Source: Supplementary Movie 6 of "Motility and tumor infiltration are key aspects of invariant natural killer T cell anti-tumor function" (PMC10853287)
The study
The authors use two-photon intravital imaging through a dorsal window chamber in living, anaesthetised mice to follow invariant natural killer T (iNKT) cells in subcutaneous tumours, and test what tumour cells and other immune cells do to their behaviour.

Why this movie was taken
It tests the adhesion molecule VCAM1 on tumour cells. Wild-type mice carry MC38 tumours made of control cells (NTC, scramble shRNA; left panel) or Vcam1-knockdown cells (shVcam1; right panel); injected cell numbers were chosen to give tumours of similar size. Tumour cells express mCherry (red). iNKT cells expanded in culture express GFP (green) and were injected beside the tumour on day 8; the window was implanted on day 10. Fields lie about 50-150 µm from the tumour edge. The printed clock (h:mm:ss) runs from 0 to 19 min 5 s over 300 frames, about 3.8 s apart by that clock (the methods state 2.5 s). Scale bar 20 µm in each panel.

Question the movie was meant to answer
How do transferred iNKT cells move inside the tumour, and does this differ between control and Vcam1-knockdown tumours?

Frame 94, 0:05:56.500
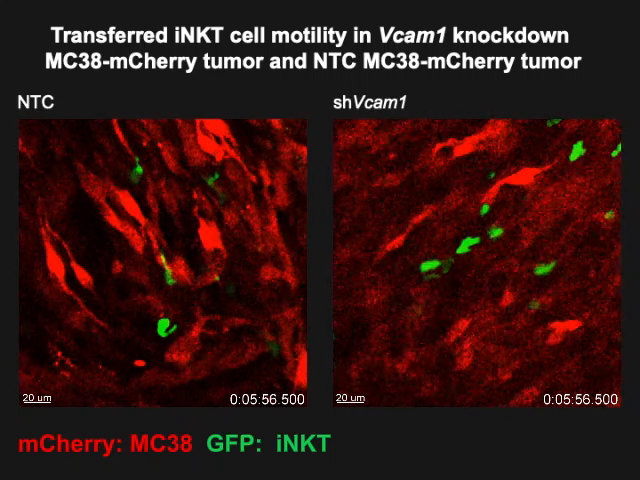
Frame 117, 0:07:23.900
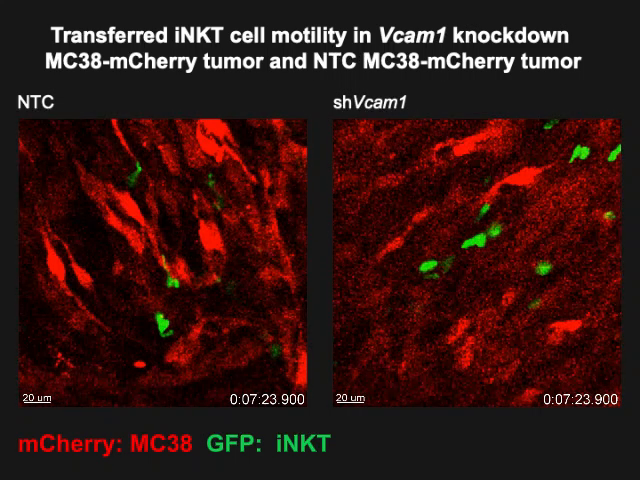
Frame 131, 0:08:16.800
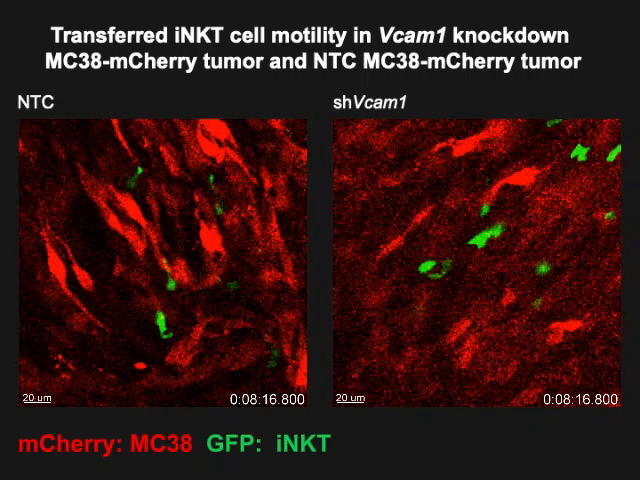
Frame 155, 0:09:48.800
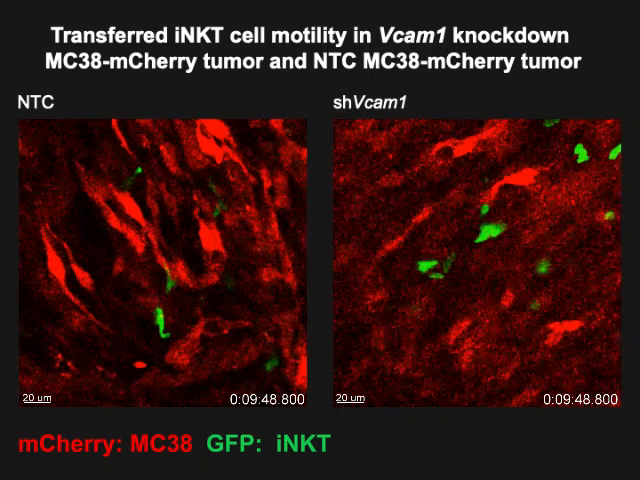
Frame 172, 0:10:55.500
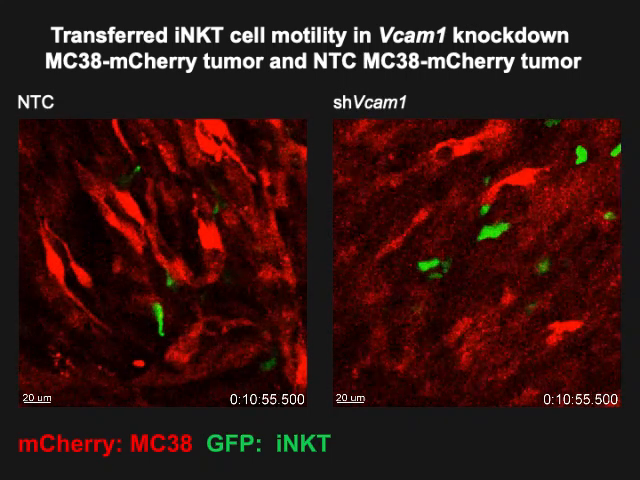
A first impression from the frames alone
A moving iNKT cell reaches a stationary one and the pair then reshapes as a single unit. Seen: the bent cell travels along the grain to a cell that had barely moved. The GFP signals merge by about frame 131 and never separate cleanly. The merged body creeps, rounds to about 16 µm, re-extends to about 25 µm and makes a step with a retracting tail by frame 300, when a notch appears. Inference: two adherent T cells sharing one axis of protrusion and contraction would be unusual. Alternatives are one cell sliding over the other in depth, or the original neighbour sinking out of view so that only one spread cell remains. T cells can adhere to one another through LFA-1/ICAM1 (established), so a homotypic cluster is plausible without tumour VCAM1.

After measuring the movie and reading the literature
Two tumour immune cells meet and overlap
In one tumour lacking the adhesion molecule VCAM1, one crawling immune cell reaches another and their green outlines stay joined for the last 12 minutes, but a flat one-colour movie cannot tell a true pair from overlap or from a single remaining cell.

What could not be tested comes first. Deciding between a pair, an overlap and a lone cell needs two colours or z-stacks; the movie has one saturated green channel and no stated depth. The first reader's brightness test was run and does not discriminate.

The event itself is real, as one encounter in one field. In the Vcam1-knockdown tumour a crawling iNKT cell reaches a neighbour that had stayed in place for about 80 frames. Their outlines join between frames 108 and 122, depending on threshold, and stay joined for the remaining 12 minutes. The joined body shortens to 18 um, lengthens to 26 um, retracts a tail and ends two-lobed.

Reading this as two cells moving as one unit goes beyond the pixels. The neighbour was fading from about frame 80, before it was touched, while the mover stayed at the display ceiling, so it was probably leaving the focal plane. A dim patch beside its old centre disappears around frame 198 and returns by 252. Area falls from 232 to 162 um2 and returns to about 225 um2, with GFP following. That suits one cell sliding over the other and partly uncovering it, which I hold at about 55%.

Several measurements count against even that. Across all six movies 32 of 61 bright solo tracks show a GFP rise as large as this recovery, and 45 of 96 solo tracks vary in area by 1.75-fold or more. The merged body's GFP minimum, 50.5, scarcely exceeds the mover's own maximum of 48.3. Single cells in Movie 2 form the same notched shapes. The late dip between lobes is 9-18 grey levels, above 2-7 in those single cells, but the plainly separate pair gave 86-133. So a departed neighbour and one spread cell remains about 35% likely. Its main difficulty is size: only 4 of 61 solo tracks reach 220 um2, none in this panel.

Meetings are ordinary here. Movie 1 shows two cells share one outline for about 67 frames and separate. The paper's Fig. 4i shows two iNKT cells passing in a knockdown tumour. With one meeting in the knockdown field and none in the control field, nothing ties this to VCAM1.

The searched text, Fig. 4, Supplementary Figs. 4 and 5 and the review file do not discuss iNKT-iNKT contact. Homotypic clusters held by LFA-1 and ICAM-1 are known for CD8 T cells in tumours. A crawling iNKT doublet would be new, but is not shown.

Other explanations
1. Neighbour sinks out of view and the mover alone makes the later shapes, ~35%. For: neighbour dimming before contact; dim patch nearly gone at 198; single smooth outline at 190-235; solo cells notch (Movie 2, smoothed minimum solidity 0.76-0.79), gain GFP 1.3-fold often (32/61), and 7 of 61 reach 200 um2, 4 of 61 reach 220 um2. Against: none of those 7 is in this panel; late double peak.
2. Adherent pair sharing one protrusion-contraction axis, ~8%. For: no separation in ~12 min; both lobes advance as one tail retracts. Against: no late boundary like the early one; one event; one cell, or two merely overlapping, would look the same.
3. Drift, splice or codec artefact, ~2%. Against: no repeated frames, offset under 2 px, adjacent cells stay in place.

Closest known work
PMC6143661 (opened by passages), nearest: activated CD8 T cells form LFA-1/ICAM-1-dependent homotypic clusters in mouse tumours. Same: T-cell to T-cell contact in tumour. Differs: CD8, aggregates of four or more, fixed images. Left as new: only one live iNKT-iNKT encounter, adhesion unproven.
PMC7669268 (opened by passages): CTLs recruit each other through CCL3/CCL4. Differs: long-range chemotaxis, not a pair.
PMC10853287 (source, opened): Fig. 4i, two iNKT cells passing.
Searches for moving T-cell doublets and NKT homotypic adhesion gave no direct match; titles and abstracts only.

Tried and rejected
GFP conservation: proposed as the refuting test, run against solo cells, failed to discriminate (32 of 61 solo tracks recover at least 1.29-fold). My earlier statement that the mover alone never exceeded 41 was wrong: its maximum is 48.3. Area conservation: rejected (45 of 96 solo tracks vary 1.75-fold or more). Internal boundary: detects the early contact, only weak late. Shape alone: solo cells also notch. Knockdown versus control: 1 versus 0 meetings, uninterpretable.

